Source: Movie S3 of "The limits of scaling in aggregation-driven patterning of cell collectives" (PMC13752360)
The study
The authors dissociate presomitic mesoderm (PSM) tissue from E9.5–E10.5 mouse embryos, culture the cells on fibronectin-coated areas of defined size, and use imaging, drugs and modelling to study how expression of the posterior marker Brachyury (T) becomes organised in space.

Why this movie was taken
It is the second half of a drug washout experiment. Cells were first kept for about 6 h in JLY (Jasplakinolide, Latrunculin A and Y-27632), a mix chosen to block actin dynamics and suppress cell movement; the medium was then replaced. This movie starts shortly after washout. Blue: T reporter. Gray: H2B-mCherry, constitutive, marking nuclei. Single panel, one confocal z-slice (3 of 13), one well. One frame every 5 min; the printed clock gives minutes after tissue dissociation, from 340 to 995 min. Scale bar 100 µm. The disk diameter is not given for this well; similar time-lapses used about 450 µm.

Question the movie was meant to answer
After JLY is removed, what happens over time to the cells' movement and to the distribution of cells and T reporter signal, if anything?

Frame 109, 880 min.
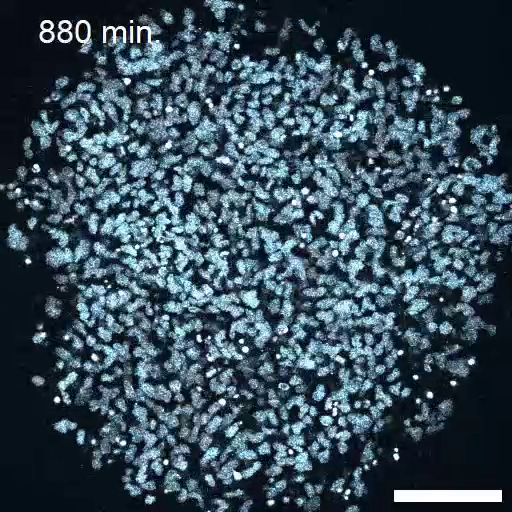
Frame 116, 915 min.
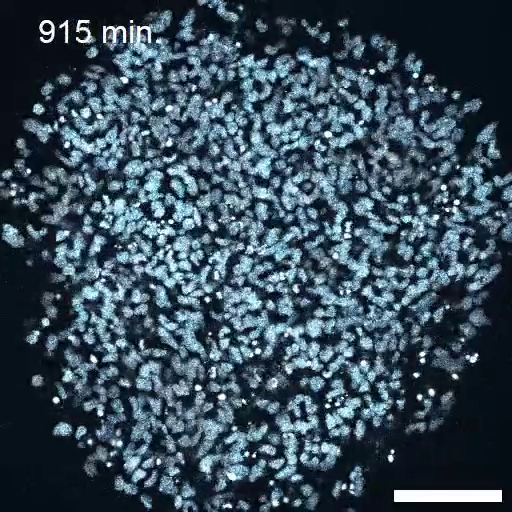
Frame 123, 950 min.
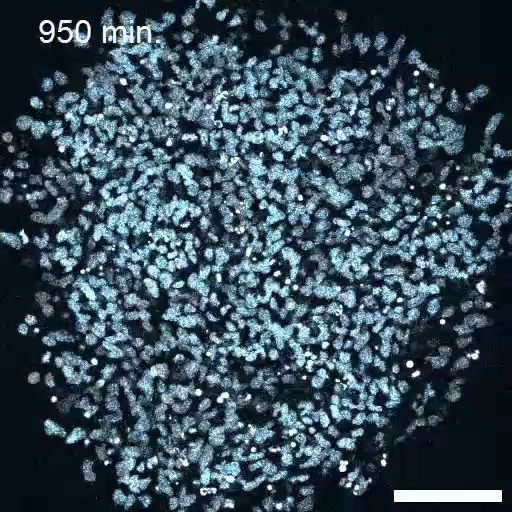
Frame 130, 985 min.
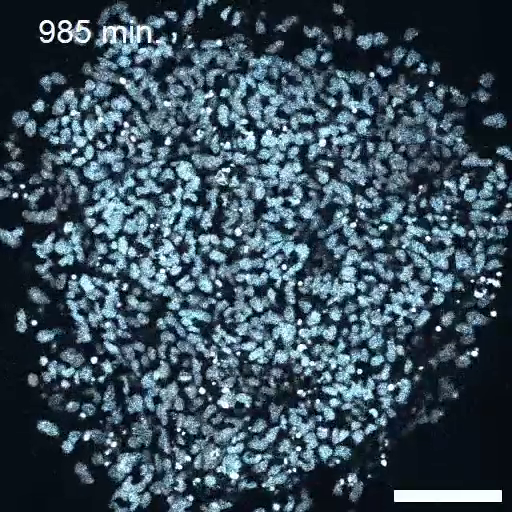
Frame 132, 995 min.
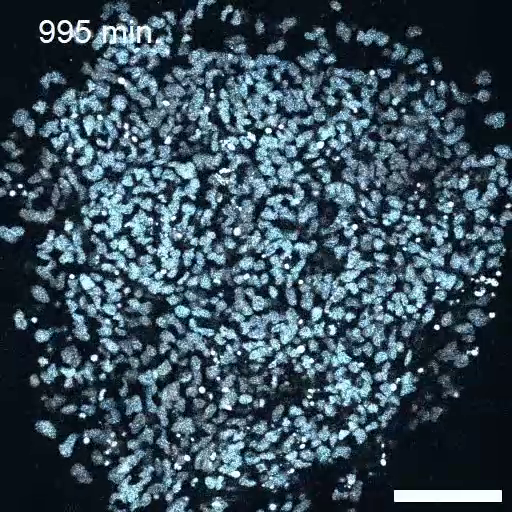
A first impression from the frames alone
Dense T-positive core becomes separated from a sparse halo of T-low cells. Seen: late in the movie the sheet has a compact T-brighter interior, with scattered T-dim nuclei outside it on several sides. At the lower right a cell-poor lane separates the two, and the lane is clearest from about 930 min. At the upper edge a loose outer belt surrounds denser cells by 975-995 min. Cells that only diffused outward should give a graded density, not a lane. Inference: T-positive cells may cohere or contract into a core and leave T-low cells behind, or T-low cells may lose cohesion and crawl off. Either would couple cohesion to T state in a dispersing mesenchyme. A T-bright group still touches the right rim, so the separation is incomplete.

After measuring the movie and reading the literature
Cell-poor gap opens beside marker-low rim cells
Hours after drug washout, a narrow strip with few nuclei opens at one side of the culture between a dense interior rich in the posterior marker Brachyury and a few rim cells whose marker level fell; this fits the clustering of marker-positive cells that the paper describes, and what causes the strip is untested.

The tests that would settle cause could not be run: no adhesion perturbation, no other z-slices, no replicate washout wells. Figures and the SI could not be opened.

The first reader saw a dense T-positive core part from a sparse T-low halo. The separation is real but local. A cell-poor lane exceeds the noise of the motionless early sheet in 2 of 12 sectors, both at the right to lower right; the top is borderline, and nine sectors have none. At the lower right, cover at frame 120 drops from 0.79 to about 0.5 and rises to 0.86 inside; no trough existed at frame 75, although the zone was thin at frame 30.

The T difference is stronger. With H2B level and cover matched, lower-right halo T/H2B falls from 0.39 to about 0.10 between frames 5 and 120, while the core stays near 0.31-0.36. In flow-traced nuclei, T/H fell by over 30% in 12 of 15 lower-right and top halo nuclei against 6 of 22 core nuclei, and all 15 began near the margin. This favors loss of T at the rim over sorting of cells already T-low. Some sorting remains possible: the unmatched rim was already at 0.6-0.7 of core by frames 54-72.

I narrow my earlier claim that T loss comes first. The order is clear in 1 of 3 lane sectors. All three lane sectors lose T, but so do three sectors with no lane. The right rim spreads furthest and stays T-high. So T loss may accompany the lane; it is not shown to cause it.

Core contraction and halo escape cannot be separated. At the lower right the gap widens about 8 px, near the flow error, while the deep core packs toward its edge; at the top the halo moves out and the core edge holds.

Other movies are mixed. S1, without JLY, has T-bright domains, a T-dim rim and gaps by eye, but its rim was dim from the start. S5 rims end T-low in 5 of 6 disks, yet the contrast grew in only 3.

The paper's text covers the main process, aggregation with T-density coupling and later T divergence, and earlier work showed peripheral loss of posterior identity in such foci. The lane is not in the main text, now read throughout. I call it a modest new case of a known kind.

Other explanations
1. Sorting of cells that were already T-low: about 15% as the main cause. For: rim-to-core T was already 0.6-0.7 at frames 54-72, S1 had a dim rim at 200 min, and sorting occurs in mixed ePSM cultures. Against: 12 of 15 traced halo nuclei lose T in place, and all 15 start near the margin. Flow error allows some exchange.

2. Escape of rim cells without core condensation: about 15%. For: top halo moves out 16 px while the core edge is flat. Against: right rim moves out 32 px and stays T-high; lower-right core packs toward its edge. The lower-right halo-to-edge gap widens only about 8 px, near flow error, so this is not excluded.

3. Focus or z geometry: about 20% that it explains much of the lane; untestable with slice 3 of 13. It does not readily explain the T/H2B fall.

4. Display, bleaching or compression as the cause of the T fall: about 3%. The core is roughly steady and sparse early nuclei read 0.3-0.4.

5. Uneven seeding or cell death setting lane position: about 20% as a contributor. The zone was thin at frame 30 and holds bright debris.

These overlap and need not sum to 100%.

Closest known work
Nearest: PMC4752819 (opened, keyword passages; the ePSM paper). Same: T high at focus centres, nuclear beta-catenin falling outward, Mesp2 later up at the periphery, posterior cells sorting to centres. Differs: foci scale, fixed T readout, no cell-poor lane in those passages.

PMC13752360 (opened, main text, the source): same aggregation and T-density coupling; differs in not describing the margin.

PMC12633790 (opened, keyword passages; zebrafish): Cadherin 2 and integrin-fibronectin adhesion solidify maturing PSM; adhesion rises as cells leave the brachyury-positive zone, the opposite direction to T-low cells being less cohesive.

PMC9033300 (not opened, abstract only): local loss of E-cadherin contacts in gastruloids; loose analogue.

Left as new: only the local marginal lane in this well and the T decline in its rim nuclei.

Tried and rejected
Withdrawn: the general claim that rim T loss comes before the gap (clear in 1 of 3 lane sectors), and that S5 supports a rim decline over time (3 of 6 disks; disk centres and radii were assumed). Rejected: whole-sheet nuclear counts, because segmentation missed dim halo nuclei; the raw outermost-band ratio, lowered by chroma blur even early, replaced by matched measures; a ring-wide lane. S1 and S6 average cover shows no consistent lane, but the threshold adapts to local brightness, so the test is weak.

